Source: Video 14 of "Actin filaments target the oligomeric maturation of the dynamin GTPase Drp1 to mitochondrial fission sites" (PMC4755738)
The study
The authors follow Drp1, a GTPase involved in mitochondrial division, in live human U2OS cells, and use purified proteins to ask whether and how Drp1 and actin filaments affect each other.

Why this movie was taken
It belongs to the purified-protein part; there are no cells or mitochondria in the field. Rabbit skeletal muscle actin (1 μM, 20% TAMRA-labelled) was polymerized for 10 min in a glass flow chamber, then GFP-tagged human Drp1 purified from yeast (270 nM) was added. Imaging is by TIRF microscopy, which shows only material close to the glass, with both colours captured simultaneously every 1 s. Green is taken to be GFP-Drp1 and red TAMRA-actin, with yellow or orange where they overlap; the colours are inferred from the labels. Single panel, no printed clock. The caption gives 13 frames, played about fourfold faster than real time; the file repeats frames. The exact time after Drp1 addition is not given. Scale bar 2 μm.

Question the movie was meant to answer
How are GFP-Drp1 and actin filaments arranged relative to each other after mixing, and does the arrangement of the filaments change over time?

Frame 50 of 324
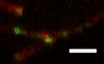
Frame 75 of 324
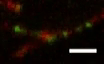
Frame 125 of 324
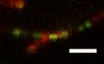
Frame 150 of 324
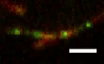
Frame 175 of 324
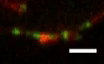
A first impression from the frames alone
A filament slides lengthwise into more overlap with no motor present. Seen: after the lower filament's Drp1-bearing end touches the central filament, its free trailing end moves toward the junction in successive recorded images. It travels about 1.5-2 µm in roughly 5 s, while actin fills in along the central filament on the other side. The apparent length stays near 3.2 µm, which argues against shrinkage or growth. Established: thermal motion alone can move a short filament this far, and non-motor crosslinkers such as anillin can bias sliding toward overlap. Inference: speed is not the odd part, because free diffusion could supply it. The odd part is that no step visibly reduces overlap. Drp1 may act as a diffusible crosslinker that ratchets or pulls filaments into register. With so few steps, chance remains possible.

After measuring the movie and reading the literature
Actin filament slides into overlap without a motor
In one event, a short actin filament touches a second filament by its tip and slides about 1.7 micrometres lengthwise along it in four seconds until the two lie side by side; whether chance motion plus sticking, crowding by the buffer polymer, or Drp1 itself gave it direction cannot be told from this movie.

When two actin filaments meet in a solution of Drp1, do they simply stick, or does Drp1 draw them together? One event in Video 14 bears on this. It is real, but its cause is untested: the paper's movies include no pair without Drp1 or without the crowding polymer.

The movie holds 13 recorded images about 1 s apart. A filament about 3.3 um long, with a Drp1 patch near its front tip, touches a longer filament at the third image. Over the next four images its rear end moves 1.74 um toward the junction, while the zone of doubled actin on the other side extends about 1.6 um. Length stays near 3.3-3.5 um and the rear end brightens, so it neither dissolved nor left the lit layer. It slid lengthwise, then swung flat against its partner. This is one pair and four steps.

Direction is the open question. Four gains in a row have a 6% chance at random, in a clip chosen because it bundled. The leading edge later slips back by 0.15 and 0.23 um. The filament was also travelling this way before contact, at 0.55-0.66 um per image. A neighbouring, not yet bundled filament end takes steps of similar size (median 0.35 um). Yet its largest four-step net move is 1.31 um in any direction and 0.70 um along its axis, short of 1.74 um. With its axial step size, such a run is unlikely (P = 0.025 given four gains); with the calculated motion of a free 3.3 um rod it is ordinary (P = 0.33). The neighbour extends out of view and may be longer or held, so this test weakens pure chance without excluding it.

Drp1 is one source of adhesion or pull. The buffer's 0.5% methylcellulose is another, since above 0.2% it bundles concentrated actin alone. In Video 13, before much Drp1 has bound, filaments touch the long one and leave within seconds, hinting that the polymer alone holds poorly. In Video 15, at higher Drp1, none of three bundling events shows a stepwise slide to full overlap, and one partner protrudes for about 24 s without being drawn in. That speaks against a strong overlap-seeking force, unless friction stops it.

The paper prints this event in Figure 8E and calls it bundling. The nearest result is anillin, shown with controls to slide actin toward full overlap. What is left as new is one example with Drp1.

I put capture, random sliding and adhesion at about 50%, a Drp1-driven bias at 20-22%, and a polymer-driven pull at 18%. Counting overlap-gaining and overlap-losing steps in many two-colour pairs, with and without Drp1 and methylcellulose, would decide.

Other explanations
1. Drp1 as a diffusible crosslinker biasing sliding toward overlap, as for anillin (about 22%). For: 4 of 4 gains, net travel above the neighbour's, motion nearly stops at full overlap, length constant. Total green in the region rises from about 20,000 (r3) to 44,500 (r13), but Drp1 may simply still be loading. Against: in Video 15 (2 uM Drp1) 1 of 1 partner left in partial overlap is not drawn in: bundle length is about 5.0-5.4 um, r36-r48, versus about 4.2 um before it straightened (r45 misread because the outline split). Dense Drp1 friction could excuse this.
2. Methylcellulose depletion attraction pulling toward overlap, Drp1 a bystander (about 18%). For: 0.5% in the buffer; above 0.2% it bundles 9.5 uM actin alone (1 uM here). Against: in Video 13 near 70-87 s, Drp1-poor filaments touch or cross the long filament and are gone within about 1-3 s (qualitative, blurred, every third file frame).
3. Flow or drift (about 4%). The left punctum stays at x 16-19 throughout, so the stage did not move; flow on free filaments only is not excluded.
4. Tail shrinkage with tip growth (under 2%): about 600 subunits in 4 s, far beyond known actin rates; length constant.
5. Tail leaving the TIRF layer (under 2%): tail brightens, about 330 (r3) to 555 (r6).
6. Residual myosin (about 2%): not tested; no control found in the passages read.

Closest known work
Nearest: PMC8319318 (opened; anillin 2021). A non-motor crosslinker slides partly overlapped actin filaments always toward more overlap, slowing as overlap grows. Same: no motor added, two filaments, overlap gained at constant length, a free-solution version in 0.1% methylcellulose. Differs: many events, anillin-free control, forces measured, not a dynamin. Left as new: a single unquantified example with Drp1 present.
PMC2443286 (opened): methylcellulose above 0.2% alone bundles actin; pairwise sliding not seen in passages read.
PMC4386032 (opened): yeast dynamin Vps1 binds and bundles actin; no sliding in passages read.
PMC9127447 (abstract only): dynamin 2 bundles actin.
Ten searches found no report of Drp1 sliding actin; they cover titles and abstracts of open papers only.

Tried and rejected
Red mass conservation: total red varies 31,000-42,000 without trend, too noisy. Drp1 patches as fixed marks: they stay, merge or jump. Automatic bundle extent in Video 15 merges neighbours at low threshold; only r36-r48 was used, checked by eye. Zippering, shrinkage plus growth, and tail lift-out rejected. My first draft's claim that the neighbour's motion supplies the observed travel was narrowed: it supplies the step size but not the net travel. Panel '7' of Fig 8E looks more like r9 than r8; not pursued.

